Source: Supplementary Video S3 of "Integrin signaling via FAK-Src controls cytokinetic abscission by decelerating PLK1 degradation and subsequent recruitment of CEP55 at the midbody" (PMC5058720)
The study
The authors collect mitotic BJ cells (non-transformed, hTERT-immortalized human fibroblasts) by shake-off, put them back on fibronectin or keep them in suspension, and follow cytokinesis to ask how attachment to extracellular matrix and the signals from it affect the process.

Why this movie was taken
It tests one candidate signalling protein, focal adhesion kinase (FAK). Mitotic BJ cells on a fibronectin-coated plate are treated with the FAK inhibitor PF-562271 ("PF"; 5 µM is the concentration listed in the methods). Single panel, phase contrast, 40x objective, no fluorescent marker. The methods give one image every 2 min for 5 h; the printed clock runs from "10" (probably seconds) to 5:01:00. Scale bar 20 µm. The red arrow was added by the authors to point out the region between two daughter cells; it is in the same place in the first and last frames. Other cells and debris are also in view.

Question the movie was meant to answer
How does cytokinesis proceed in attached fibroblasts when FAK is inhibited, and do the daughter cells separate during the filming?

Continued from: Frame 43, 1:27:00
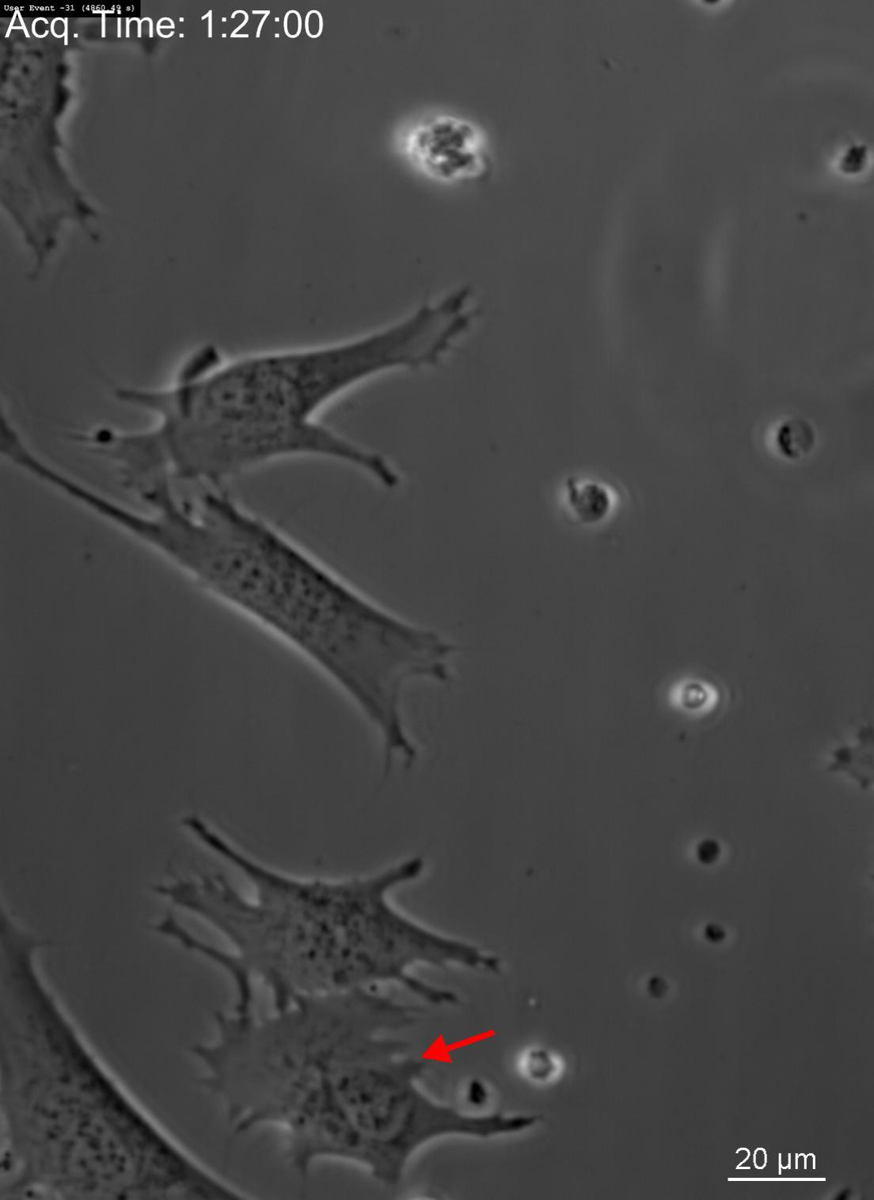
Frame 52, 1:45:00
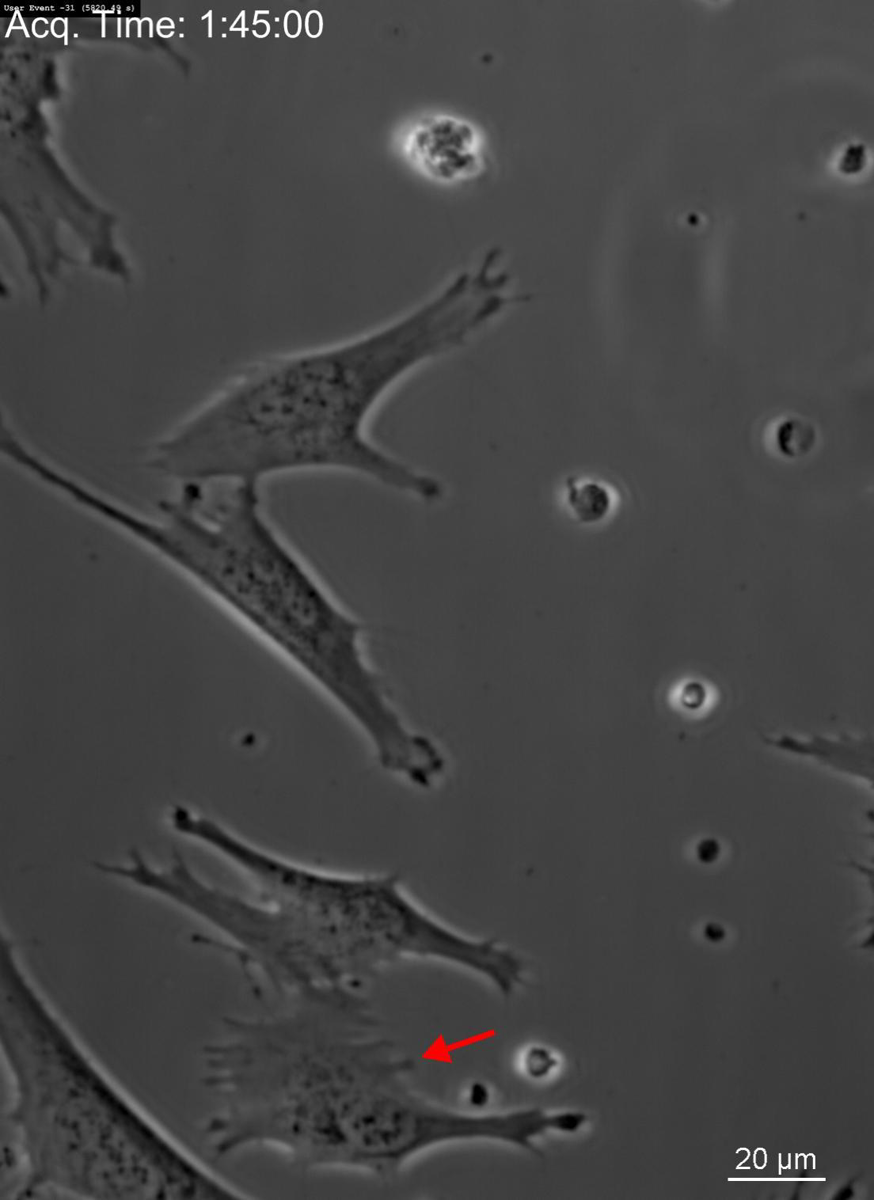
The FAK-inhibited daughters keep reshaping, and the unarrowed sisters narrow their contact to two small links. Over about ten minutes the ragged contact thins and a clear space opens within it. On one side this leaves a taut neck roughly 3 µm wide with concave edges, as if stretched by the two cells' traction; on the other, the dark granules gather into a bead lying between the sisters in a second, thinner contact. Either could contain the intercellular bridge, and the bead could be a midbody, but an adherent corner of a cell carrying granules would look similar.

The upper sister refills the flank where its process collapsed, spreading a lamella between the leftover fibres. The lower sister narrows its front fan to one blunt tip. Protrusion and withdrawal therefore both continue under the inhibitor.

In the arrowed pair, the upper sister draws in side spikes and becomes slimmer, and the bodies part by a few micrometres. The lower sister's thin, spiky lamella still meets it and hides any bridge, but the compact dark body remains in its small gap at the upper sister's inner margin. Neither pair has visibly separated.

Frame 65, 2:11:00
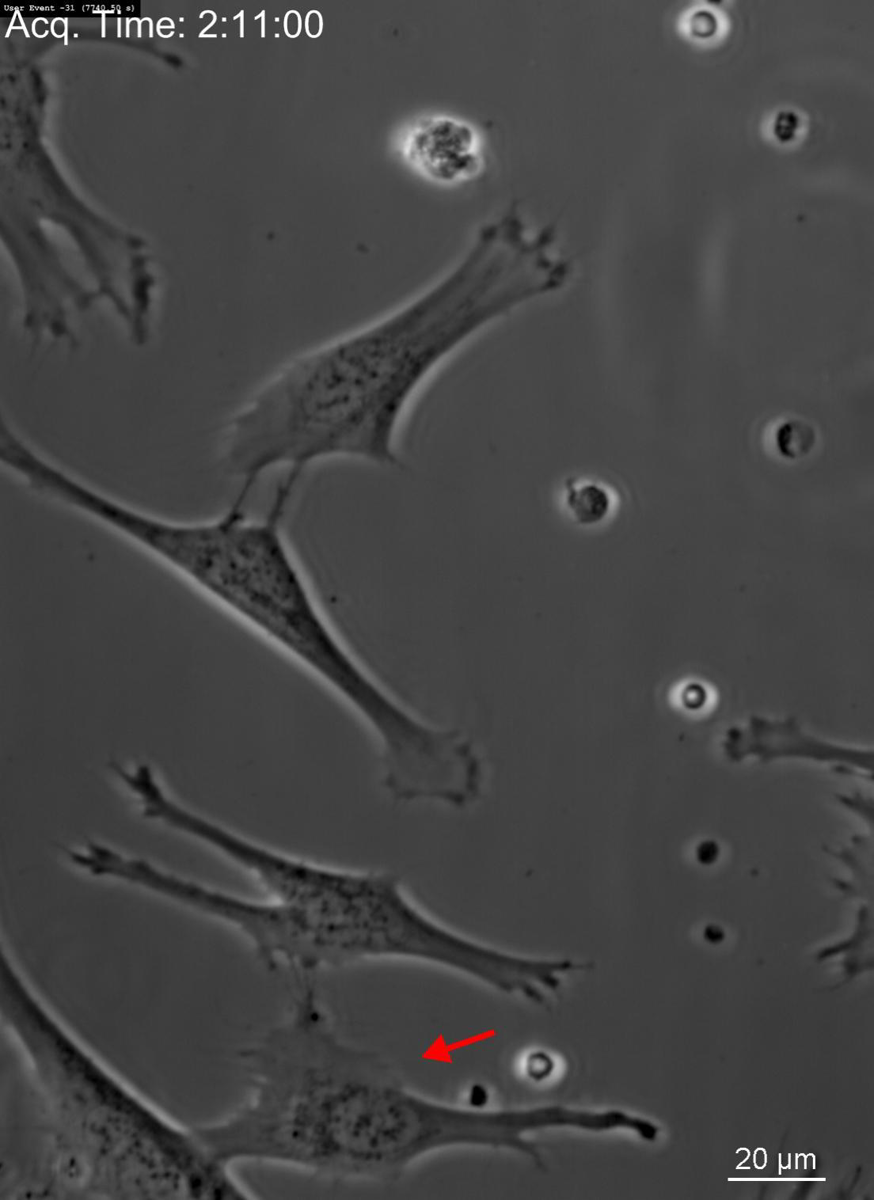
The arrowed FAK-inhibited sisters draw back from each other, exposing what may be their intercellular bridge. From about 1:53 the upper sister's ragged inner margin retracts and the lower sister's lamella tapers to a peak, drawing out a dark neck between them. The compact dark body, until now at the upper sister's margin, comes away with the neck: by 2:01 it hangs from the neck's side on a short stalk, and by 2:03 it lies on the neck itself. This makes it the best midbody candidate so far, because it is held between the cells and not inside either one. By 2:11 the neck has thinned on the upper side into two or three fine, converging threads, while the body rests at the lower sister's peak. One-sided thinning could precede an abscission cut, but retraction fibres left by the withdrawing margin would look similar, and more than one thread means that not all can be the bridge.

The unarrowed sisters now hold on by two taut strands, with the old bead at the lower base of one. The upper sister widens its front and withdraws its rear and side process, as its sister refans its front: coordinated migration that persists under the inhibitor. Traction parts the cell bodies, but neither pair visibly separates.

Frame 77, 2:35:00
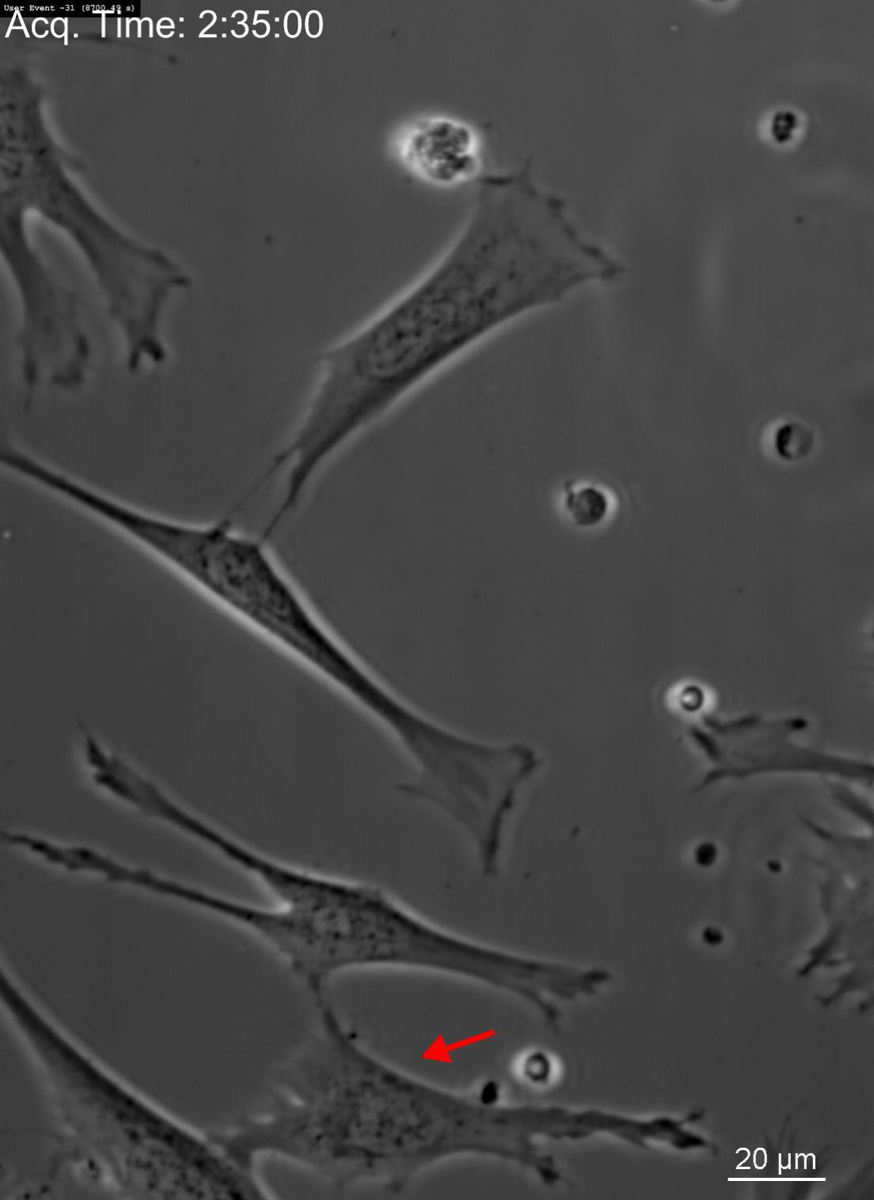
The FAK-inhibited sisters keep migrating, but their links stretch or re-thicken rather than break. In the unarrowed pair, the upper sister widens its front into a broad fan and draws its spiky rear flank into a narrow tail, with the nucleus moving forward, so protrusion and rear contraction are coordinated. Both links are pulled longer: one thins to a faint thread, while the tail tapers into the other, leaving a thicker, tense connection. Its lower sister sharpens its own fan toward a pointed tip.

In the arrowed pair, outer processes lengthen by roughly 10 µm or more, yet the bodies draw no farther apart. Two parallel fine threads span the gap until about 2:27, then merge and fill in to a darker neck, flanked by a smooth concave edge that suggests contractile tension. From about 2:15 the bead lies on the lower sister's flank, some 4-5 µm from where the threads join its peak. A midbody should lie on its bridge, so either these threads are retraction fibres or the bridge is pressed against the flank. The re-thickening also weakens one-sided thinning before abscission; cytoplasm may have flowed into the link, or a protrusion may have covered it.

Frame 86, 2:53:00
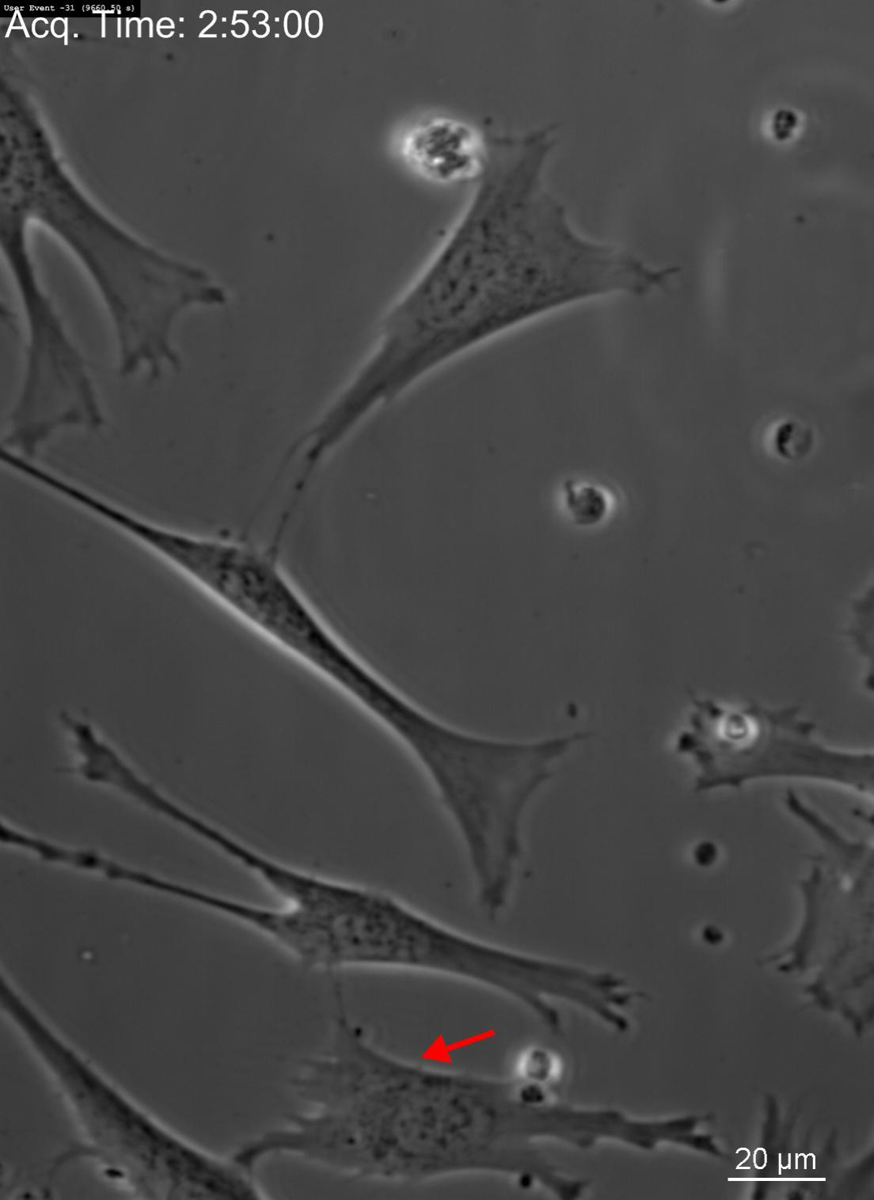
The FAK-inhibited sisters again draw their links out into fine threads, without a clear break in either pair. In the arrowed pair, the dark neck begins to thin by about 2:43 and is a faint filament by 2:53, while the lower sister's peak sinks slightly and the upper sister's underside smooths. The thickening I described was therefore temporary, probably cytoplasm or a protrusion that has since withdrawn. The bead again lies near the filament's base, so a midbody remains possible, but a retraction fibre would look much the same.

In the unarrowed pair, the upper sister's nuclear region advances and its tail narrows, reducing the thicker link to a fine, beaded strand beside the older thread. The dark granule outside the older thread's base comes away from the lower sister's flank between about 2:45 and 2:51 and stays behind on the substrate, while the thread's base slides on without it. It is therefore no longer on either link, so it cannot mark a bridge still joining these sisters; it could be debris or a shed remnant. The upper sister's front resolves into two arms, and its sister's fan likewise extends two tips with a concave edge between them, consistent with contractile tension between adhesions. Migration supplies traction, yet thinning alone cannot show whether ESCRT-mediated abscission has occurred.

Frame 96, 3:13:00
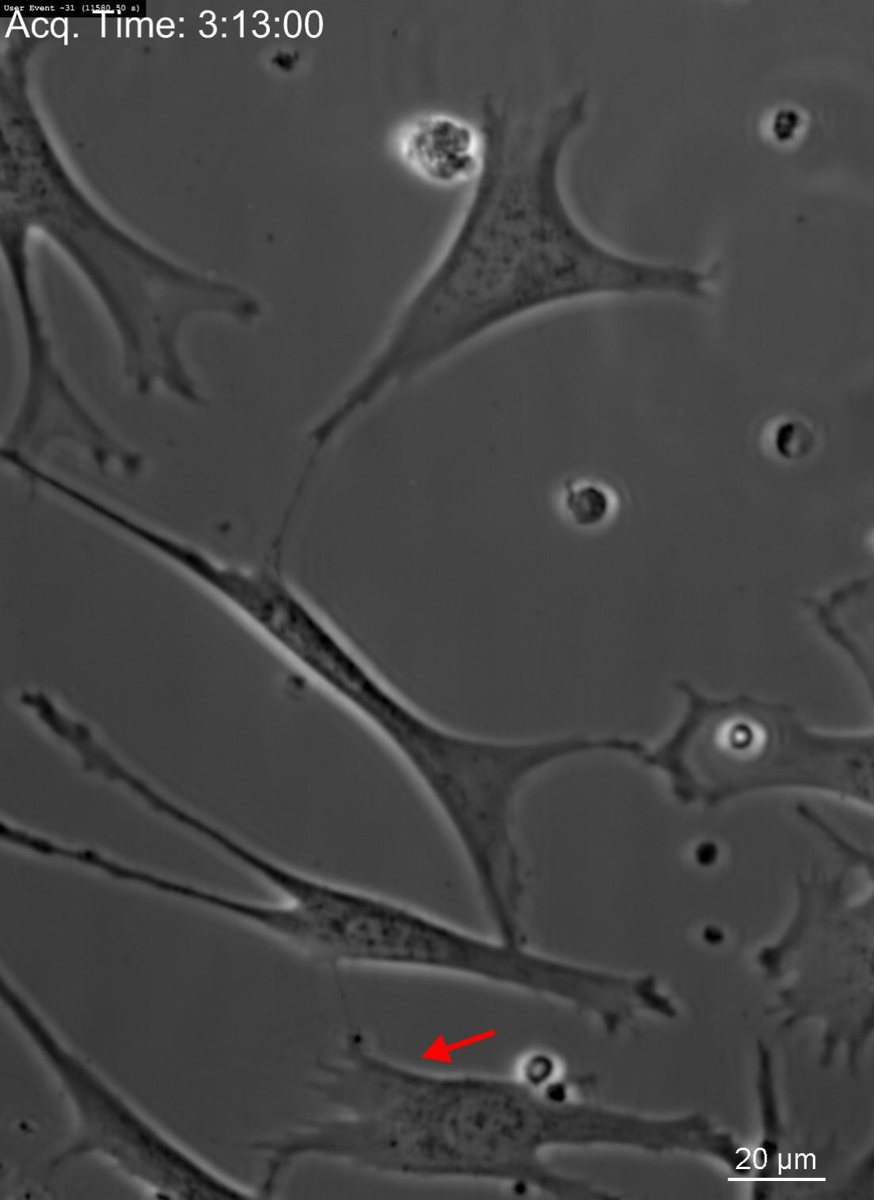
The unarrowed FAK-inhibited sisters reduce their connection to one visible filament, while their migration brings in other cells. The upper sister draws its tail back by about 10 µm and lengthens two front arms around a deeper concave edge. Two strands are still visible early on, but by about 3:07 only one beaded thread clearly spans the gap, roughly 25 µm long. The other was released, retracted or merged with it. Such loss is easy to explain for a retraction fibre, so it is not evidence of abscission.

The lower sister withdraws the lamella between its two tips as both extend, one meeting the arrowed pair's upper cell by about 3:07 and the other reaching a neighbour by 3:13. Protrusion and contraction therefore remain coupled, and these contacts may redirect its traction.

In the arrowed pair, a barely visible filament persists and the bead holds its place at the base as the lower sister's peak thins around it. That modestly strengthens the midbody reading, but no cut is visible.

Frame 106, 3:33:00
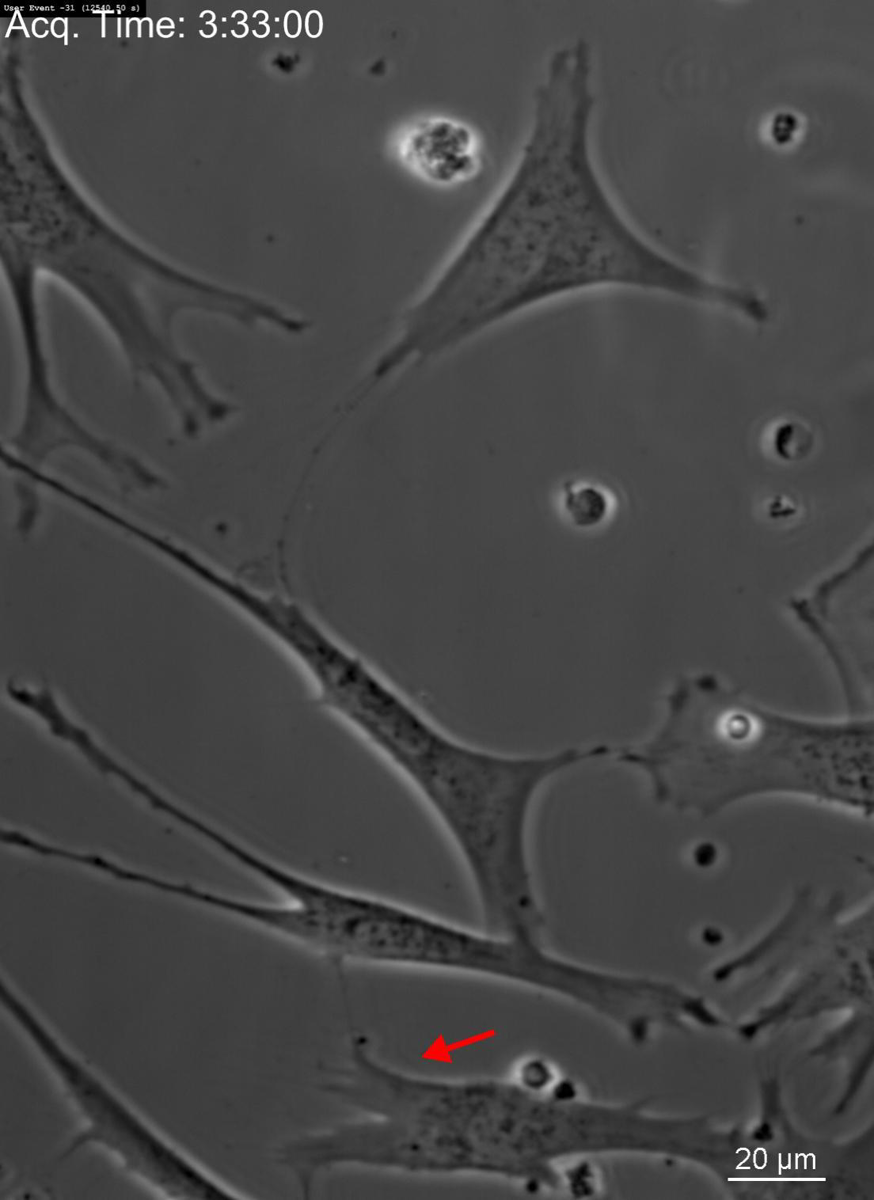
The FAK-inhibited sisters keep pulling apart, and the unarrowed pair's last thread now looks more like a fibre laid on the matrix than a taut bridge. The upper sister merges two front tips into one arm, extends both arms by about 10 µm and draws its tail back by nearly 20 µm, so rear release still follows protrusion. The thread roughly doubles to 50 µm but curves: its older part stays put while new length appears along the tail's retreat path. That favours a retraction fibre adhering to fibronectin, although an adherent bridge is possible.

The lower sister broadens its foot against the arrowed pair's upper cell, while its other contact with a neighbour thins, so its anchorage shifts.

In the arrowed pair, the filament and basal bead persist with little change in length. Its upper cell pushes its front to meet another cell, yet no cut is visible. A midbody remains possible there, but migration alone has not severed either link.

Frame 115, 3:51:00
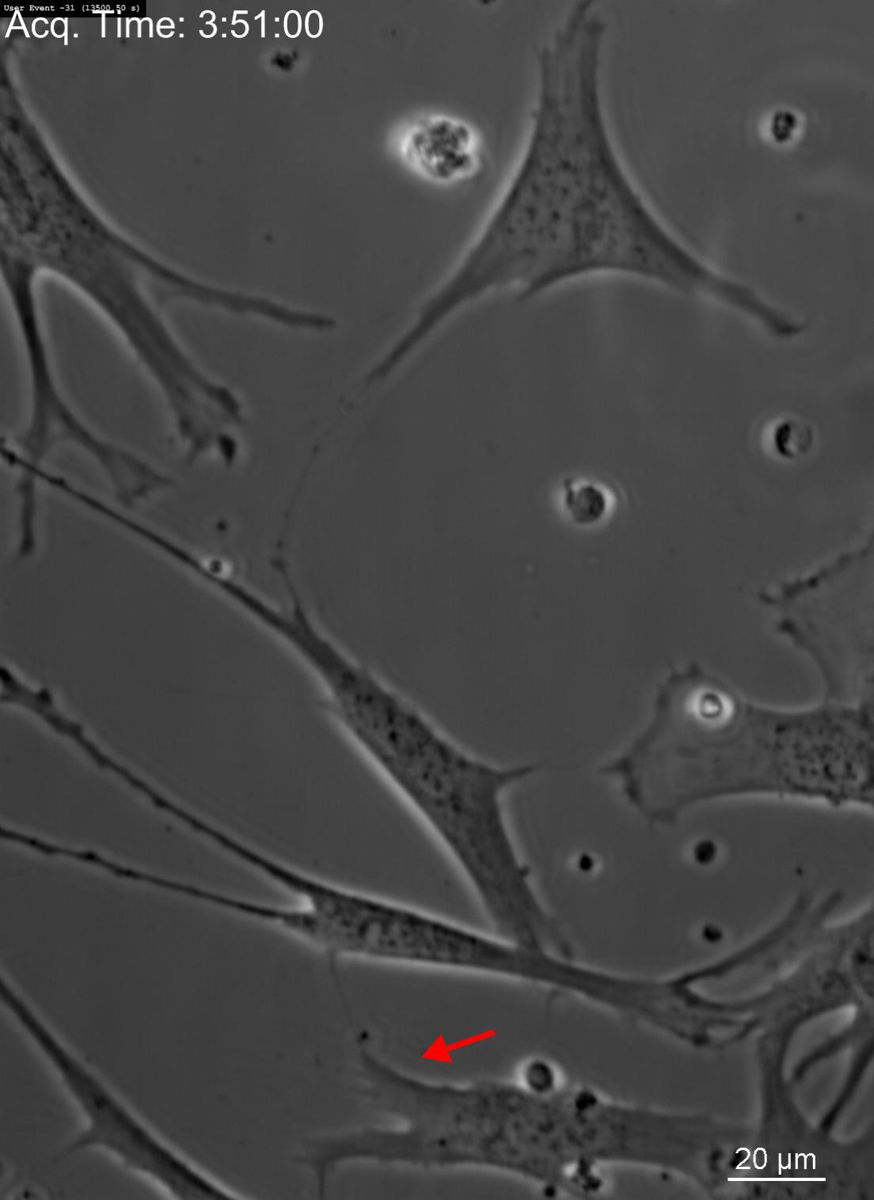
The unarrowed pair's lower sister exchanges anchors as its foothold on a neighbour gives way. Its thin contact parts between about 3:39 and 3:43, then the freed process shortens to a spike while the neighbour's edge gathers into a dark, ruffled margin. Cortical tension overcoming weak adhesion probably explains this; contact-induced retraction is possible. Its foot against the arrowed pair's upper cell also narrows but holds.

The upper sister extends both front arms by roughly 10 µm, yet its rear tip barely moves, so the tail draws into a thinner point. Rear release has temporarily fallen behind protrusion. The curved thread keeps its course but becomes fainter and more beaded, strengthening the retraction-fibre reading; phase contrast cannot establish a break.

In the arrowed pair, the faint filament and bead persist, with the lower sister's peak still tapering toward the bead. Losing a contact between neighbours shows that detachment occurs under the inhibitor, but it says nothing about abscission, and no cut is visible in either pair.

